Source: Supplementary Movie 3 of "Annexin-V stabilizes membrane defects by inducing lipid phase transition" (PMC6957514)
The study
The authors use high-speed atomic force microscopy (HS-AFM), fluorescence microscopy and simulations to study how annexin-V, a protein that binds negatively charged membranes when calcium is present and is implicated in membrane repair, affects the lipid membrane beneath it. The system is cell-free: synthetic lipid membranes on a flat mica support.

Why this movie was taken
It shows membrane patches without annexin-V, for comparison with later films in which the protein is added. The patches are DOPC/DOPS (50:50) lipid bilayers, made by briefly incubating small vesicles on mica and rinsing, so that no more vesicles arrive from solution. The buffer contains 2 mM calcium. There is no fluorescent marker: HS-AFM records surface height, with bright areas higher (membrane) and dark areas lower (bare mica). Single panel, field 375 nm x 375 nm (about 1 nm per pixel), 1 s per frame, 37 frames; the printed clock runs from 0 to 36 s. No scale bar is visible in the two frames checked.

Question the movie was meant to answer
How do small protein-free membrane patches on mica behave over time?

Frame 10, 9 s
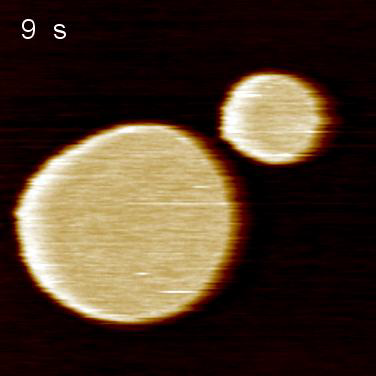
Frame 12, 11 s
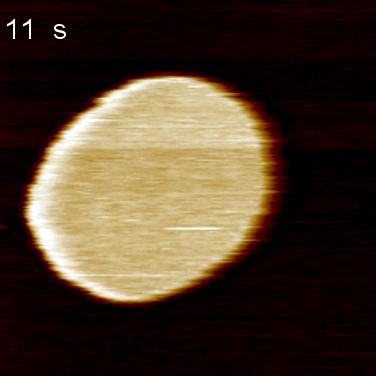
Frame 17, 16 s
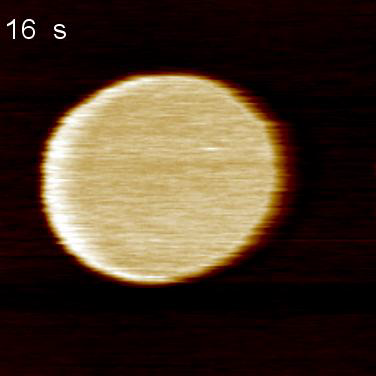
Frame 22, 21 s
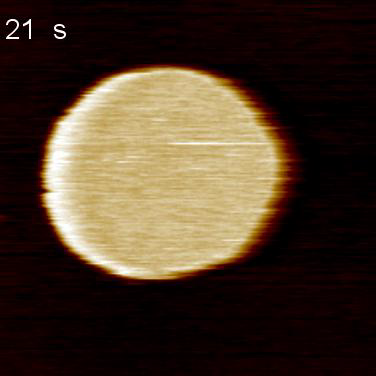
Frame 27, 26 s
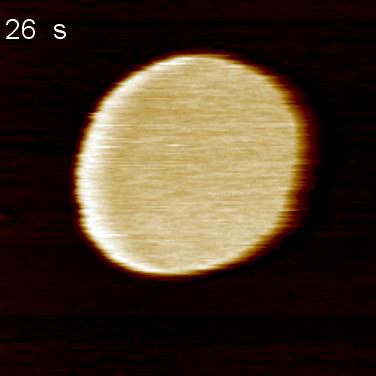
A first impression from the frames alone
Rounding has two widely separated time scales: the junction fills within part of one scan, the last rounding takes over ten seconds. Within the 10 s image, the rows recorded after the fusion line already show a filled gap and the small lobe's far edge pulled in. The sheet nevertheless stays oblong until it creeps at 23-29 s. A fluid sheet with uniform drag should relax smoothly as its driving force falls. The fast start and long stall suggest a threshold for edge motion (pinning) or two kinds of friction. Each row carries its own time, so this one image holds sub-second fusion kinetics that the frame rate hides.

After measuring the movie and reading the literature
Merged membrane patches round fast; later stall is separate
When two tiny membrane patches merged in one movie, a single image caught the junction filling within about 0.2 s and most of the peanut shape went within about 3 s, while the oblong shape seen later points another way and so is not simply unfinished rounding.

Two protein-free patches merge at about 10 s. The first reader saw the junction fill within one scan, then a sheet oblong until 23-29 s, and proposed edge pinning or two frictions. The evidence is one fusion, plus one comparison in Movie 2 that does not behave the same way.

The fast part is seen. Frame 11 was scanned bottom to top: its lower rows match unfused frame 10 to 1.8 px and differ from frame 12 by 19.4 px. The edge jumps about 40 px at rows 167-164, and the next ~0.2 s of rows show a filled notch.

The slow part was misread. Along the fusion axis elongation runs 0.396, 0.184, 0.118, 0.100, 0.104, 0.035 from 10 to 15 s, against 0.05-0.11 in the unfused patch. A small tail to 14 s is possible. The oblong of 14-23 s is horizontal; it rises from 0.06 to 0.13 after the fusion shape has mostly gone and resembles the 0.15 before fusion. Its axis turns from 35-42 degrees to about 0. Release is abrupt: the left edge jumps 16 px between frames 25 and 26.

Two time scales alone do not demand a threshold. Under edge tension and uniform drag, relaxation time grows as size cubed, so notches fill first. But the test is not clean. Frame 11 alone prefers 8e5 nm3/s, which predicts 0.041 at 11 s; 0.184 was seen, more than baseline can supply. A joint fit at 5.5e5 works if the baseline is the early 0.085, but is poor if it is the final 0.04. One drag therefore serves to about a factor of two in this event. It does not carry over: Movie 2's fusion is roughly 5-10 times slower than scaling predicts, in a crowded, growing patch. A threshold model was not fitted. Wandering of the patches gives a tension of roughly 16-64 pN, near published 20-62 pN, from only nine steps in a drift-corrected movie.

The cause of the later hold is untested. It lasts about 9 s, far beyond the fitted relaxation time, and a bare patch in Movie 4 also stays oblong. Pinning could do this; so could tip force, since the shape lies near the fast-scan axis. Low shape noise does not decide: it is low in one component only, and equally low in the final round state.

The paper's Fig. 3b plots centre displacement, including the stall, not shape. What is new is the axis split and the row-timed fusion. Line scans across the neck and a tip-force series would decide.

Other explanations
A. Edge pinning or yield threshold (the reader's idea). ~30% as cause of the horizontal hold; ~25% as needed for the fusion rounding, raised because frame 11 alone prefers about twice the drag-limited speed of the later decay. FOR: the oblong lasts ~9 s against a fitted time of 0.3-0.8 s; one edge releases abruptly; Movie 4 patch holds about -0.20 over frames 1-7. MIXED: horizontal scatter at 15-22 s (0.006) is below the blur-corrected thermal estimate (0.012-0.025), but diagonal scatter then (0.014) is not; and the final round state is equally quiet (0.007), so low noise is not specific to the oblong. AGAINST: it appears after rounding, on another axis; no pinning site seen.

B. Tip or scan effect. ~35% for the horizontal hold. FOR: near the fast-scan axis; bright streaks in frames 24-25 precede release. AGAINST: edge blur constant; Movie 4 elongates vertically. Not testable without tip-force data.

C. Uniform drift. Under 10% for the shape change (a 19 px width loss in one frame cannot come from drift across millisecond lines, inference). May add to the 24-29 s translation; mica texture test gave no usable correlation.

D. Two kinds of friction or drag that varies in place. ~20%. FOR: factor ~2 between fast and late fits, Movie 2 much slower. AGAINST: initial shape and baseline uncertainty are as large in the main movie; Movie 2 is crowded and fed.

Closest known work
Nearest: PMC6957514 (opened, source), same event; it plots centre displacement only. Left as new: shape split by axis, row-timed fusion, drag fit.

PMC8188222 (passages opened): edge tension from pore closure, ~20 pN at 50% charged lipid, 62 pN with calcium. Same driving force; free vesicles, other lipid, no substrate drag.

PMC9097520 (passages opened): lipid and polymer patches on glass/PDMS, lipid patches fuse with neighbours; no rounding time in the passages read.

PMC6037701 (one passage opened): annexin-7 lenses in a supported patch merge like drops; different object.

PMC8786952 (not opened, abstract opening only): bubble coalescence in a Hele-Shaw cell, a mathematical analogue.

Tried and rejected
- Top-down scan direction: lower rows of frame 11 match frame 10.
- Aspect ratio alone: merges two axes into one apparent stall.
- Trailing-edge blur as cause: constant.
- Mica texture for drift: no usable correlation.
- First row-by-row clock: left and right edges disagreed by up to ~3x; replaced by fits over contact positions.
- Frame 11 fit carried forward unchanged: fails at 11-13 s; reported as evidence against a tight one-drag fit.
- Low shape noise as proof of pinning: withdrawn; one of two components only, and the final round state is just as quiet.
- Movie 2 as a clean repeat: total elongation falls ~0.58 to ~0.17 over ~10 s at R 126-135 nm; touches the field edge, crowded, growing.
- Literature: ten searches, titles and abstracts of open papers only; no direct report found.

